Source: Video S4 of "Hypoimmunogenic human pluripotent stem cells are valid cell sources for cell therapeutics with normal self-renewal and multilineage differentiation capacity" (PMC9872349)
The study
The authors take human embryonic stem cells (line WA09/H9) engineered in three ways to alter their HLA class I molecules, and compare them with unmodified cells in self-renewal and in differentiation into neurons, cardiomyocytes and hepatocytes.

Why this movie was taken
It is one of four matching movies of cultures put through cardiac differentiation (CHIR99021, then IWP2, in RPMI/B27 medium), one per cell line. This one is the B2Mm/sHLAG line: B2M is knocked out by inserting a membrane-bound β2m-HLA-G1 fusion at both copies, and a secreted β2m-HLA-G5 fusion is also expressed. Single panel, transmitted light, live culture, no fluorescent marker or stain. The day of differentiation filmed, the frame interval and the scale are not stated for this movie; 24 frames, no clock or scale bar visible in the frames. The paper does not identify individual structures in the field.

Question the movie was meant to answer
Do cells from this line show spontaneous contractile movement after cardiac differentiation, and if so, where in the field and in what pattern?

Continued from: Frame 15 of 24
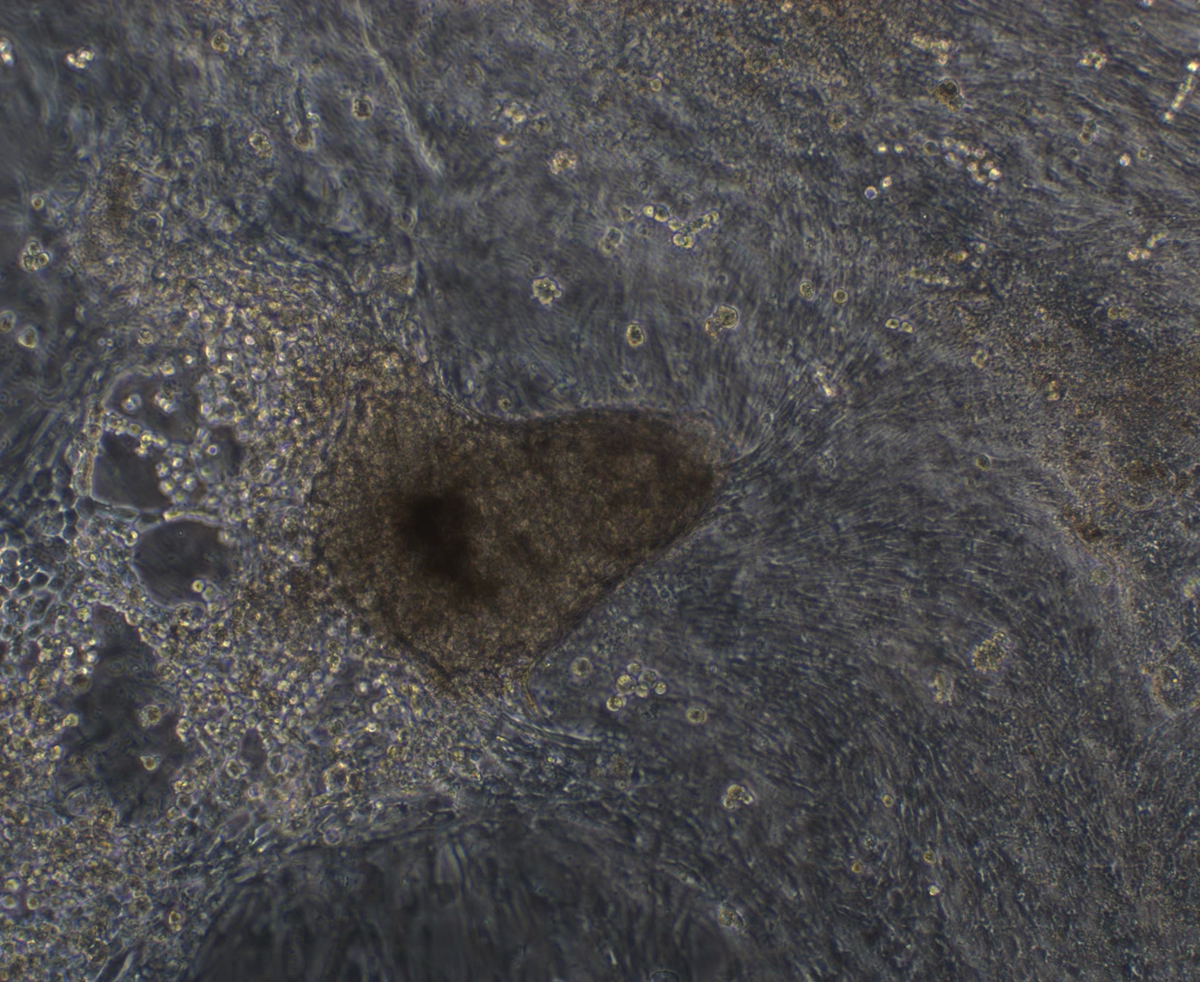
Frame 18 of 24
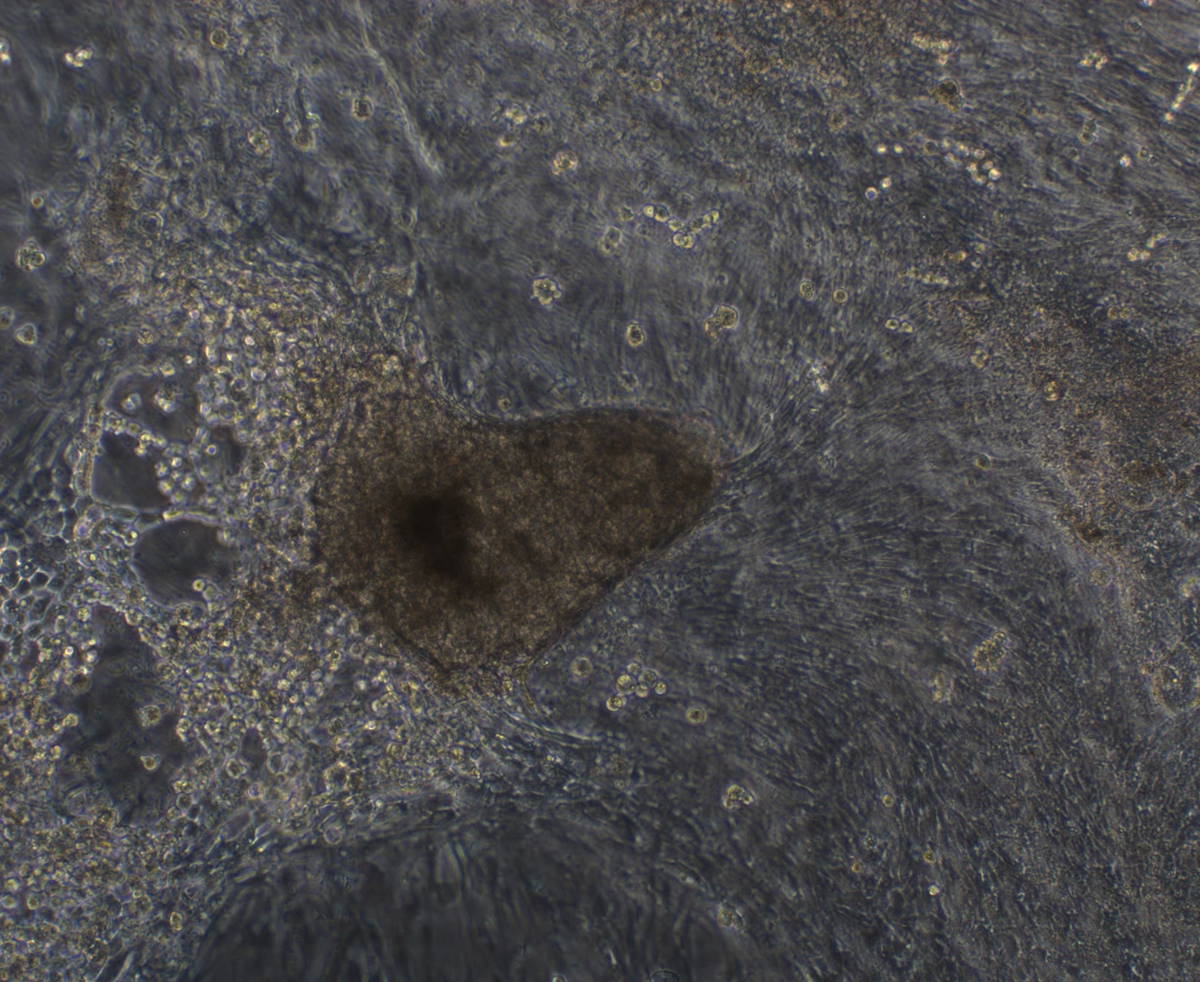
The dense mass contracts a fourth time at frame 18. Through frames 16 and 17 it rests, soft-edged and granular on its loose-cell flank, as expected between action potentials with calcium low. At frame 18 the upper shoulder and lower margin draw inward together, the flank darkens and its border sharpens. The displacement is about 40% of that at frame 13, but it is far above anything seen in the resting frames.

The way the tissue moves closely matches frame 7. The margins converge, the lower-pole strands are pulled in, and the loose cells and gap rims beside the flank shift slightly as well. The same cells therefore probably took part, caught at a similar phase. This contraction comes five frames after the onset at frame 13, against three-frame spacing before, so the sampled beats are not evenly spaced. Irregular firing or beats falling between frames could explain that.

The crease on the lower flank persists as a fold. The tapered tip holds almost still, and the refractile cell beyond it keeps drifting without recoil.

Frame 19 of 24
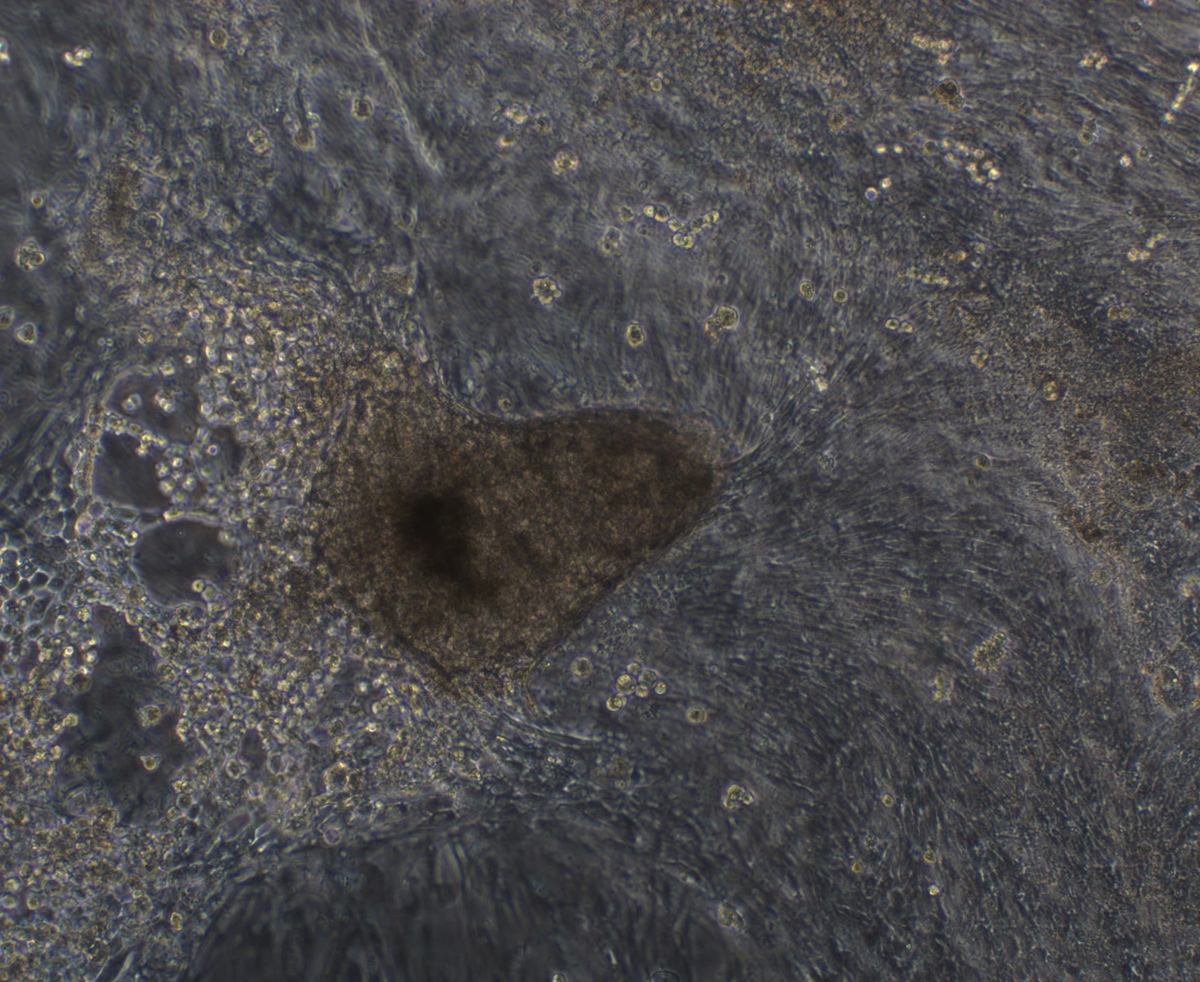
The dense mass relaxes at once, completing its fourth contraction. Between frames 18 and 19 the upper shoulder and lower margin move back out, the flank brightens to its resting level, and granular texture returns along its border. The broad end regains the shape it held at frame 17, as expected when calcium falls, crossbridges detach and the stretched surroundings recoil. The lower-pole strands and the cells beside the flank return too.

As at frames 7 and 10, the shortened state appears in only one frame. Its smaller size need not mean a weaker beat: a frame taken while the tissue is shortening or relaxing would show only part of the full movement. Fewer recruited cells or a smaller calcium release remain possible.

The broad end has now shortened and recovered four times, with sampled onsets three, three and five frames apart. That establishes repeated local contraction in this unmarked tissue, but not its rate or rhythm. The tapered tip and the distant sheet remain uninvolved.

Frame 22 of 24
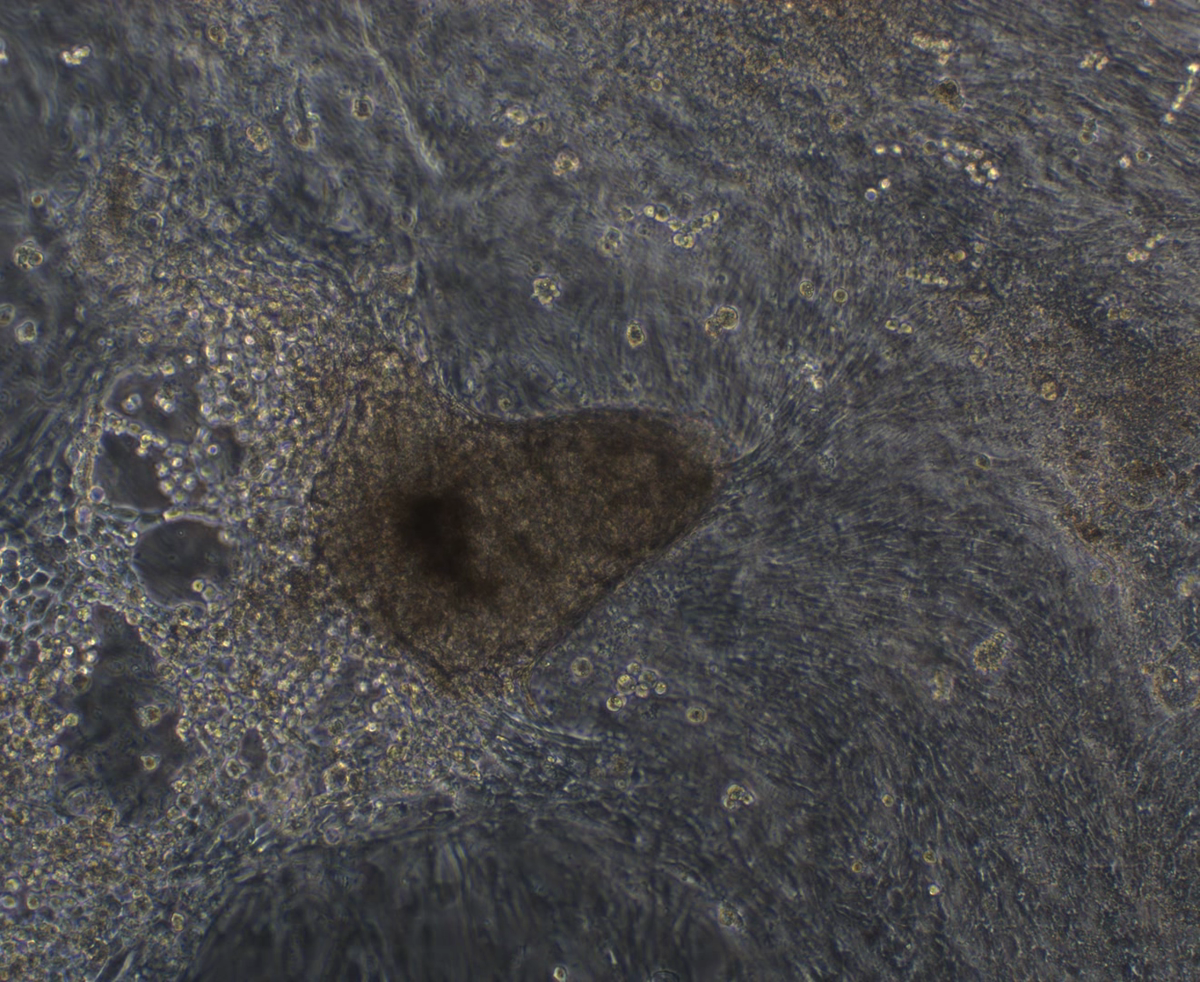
The dense mass is close to rest after its fourth contraction, with only a faint movement at frames 21 and 22. At frame 20 the broad end is relaxed. In the next two frames its upper shoulder and lower margin sit very slightly inward, by less than a tenth of the shift at frame 13, in the same converging pattern as the larger beats. A similar trace appeared at frame 5, and another at frame 11 just after a contraction. The cells may be finishing a beat that fell between frames, or a small group may be firing weakly; the movement is too slight to count as a full contraction.

If these are immature cardiomyocytes, most are probably between action potentials with calcium low and sarcomeres long. The quiet is no longer than the stretch through frames 1 to 4, so beating need not have stopped.

The lower crease persists at rest, as a fold would. The gaps and cords stay unstrained. The refractile cell beyond the tip has nearly stopped, without any recoil, which suits medium that is coming to rest better than muscle pull.

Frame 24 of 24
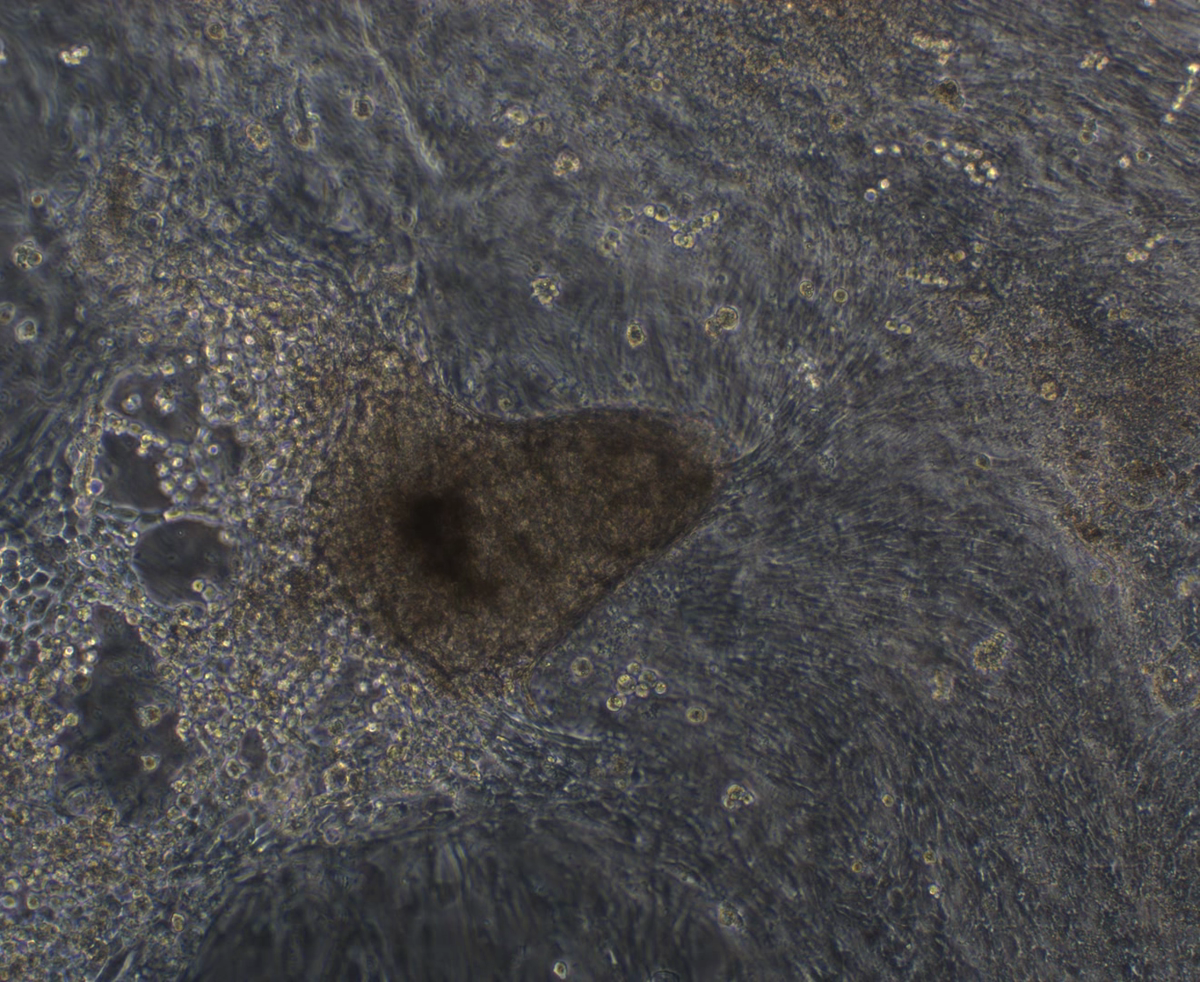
The dense mass is at rest in both closing frames. The faint inward shift of frames 21 and 22 has gone by frame 23, and frame 24 is almost identical: shoulder, core and lower margin hold their places, so no new contraction begins before the movie ends. The cells would be between action potentials, with calcium low and the tissue held at its resting shape by its own elasticity.

Over the whole movie, the broad end shortens and recovers four times, at frames 7, 10, 13 to 14 and 18, in the same region each time. Cardiomyocytes are the simplest explanation, though no marker confirms their identity. The margins of the broad end pull on the strands and cells attached to them, while the tapered tip and most of the sheet show no clear beat. The line can therefore still build a contractile machine that releases and resets. These 24 frames cannot give its true rate or rhythm, since the frame interval is unknown and beats may fall between frames.

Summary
This culture, put through Wnt activation and then blockade to favour cardiac fate, holds a thick mass that probably contains cardiomyocytes. In stem-cell-derived cardiomyocytes, spontaneous calcium transients need both entry through L-type channels and release from the sarcoplasmic reticulum, and reuptake by the SERCA pump refills that store [PMC3069979]; shortening and relaxation follow the calcium.

The mass rests through frame 4 and stirs only faintly at frame 5. Its broad end contracts abruptly at frame 7 and is fully relaxed at frame 8. A weaker contraction at frame 10 is almost gone at frame 11. The strongest comes at frame 13, persists at frame 14 and is released by frame 15. A fourth appears at frame 18 and is gone at frame 19. Only a trace of inward movement follows at frames 21 and 22, and the movie ends at rest. Each time the upper shoulder and lower margin draw together and then return, as elastic recoil predicts.

The strands at the lower pole are pulled along, and loose cells beside the flank shift slightly. The tapered tip and most of the sheet show no clear beat. Loose refractile cells drift without recoil, probably carried by the medium.

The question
Yes, this culture contracts spontaneously. Movement is concentrated in the broad end of the dense mass: its upper shoulder and lower margin converge, its core slides toward the loose-cell flank, and that flank darkens and sharpens. At frame 13 the broad end narrows by about 4%; the displacements at frames 7, 10 and 18 are about 57%, 28% and 38% as large.

The pattern is local and repeated, with sampled onsets three, three and five frames apart. Rate and regularity cannot be determined, because the interval is unknown and beats can fall between frames. The matching movies show similar brief excursions: the mass of unmodified cells shifts strongly about every four frames at first, and that of the line with membrane-bound HLA-G alone moves at frames 3, 7 and 13 before a long rest. One field per line cannot rank them. Cardiomyocyte identity is inferred without a marker.

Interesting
1. At frame 13 the margins of the broad end move about ten times as far as the tapered tip. Contractile cells may be concentrated there, or the tip may be stiffer or poorly coupled. I am confident of the difference, not its cause. Calcium imaging followed by cardiac troponin T and connexin 43 staining would separate these explanations.

2. The contractions differ in size, but frames 7 and 18 displace the tissue in nearly the same pattern, while frame 10 moves the core more than the margins. At frames 7 and 18 the cells around the gaps shift slightly more than at frame 13, although the mass itself moves less. The frames may therefore sample different phases of similar beats, though variable recruitment or calcium release could also explain it. Confidence is low; fast video with calcium or voltage imaging, with pacing, would test it.

3. The loose cell beyond the tip and a loose cell pair on the far side slow about tenfold from the first frames to the last, smoothly and without following the contractions. Slowing medium flow after handling would explain this better than active migration. Confidence is moderate; tracking inert beads and viability-stained cells after the dish settles would test it.

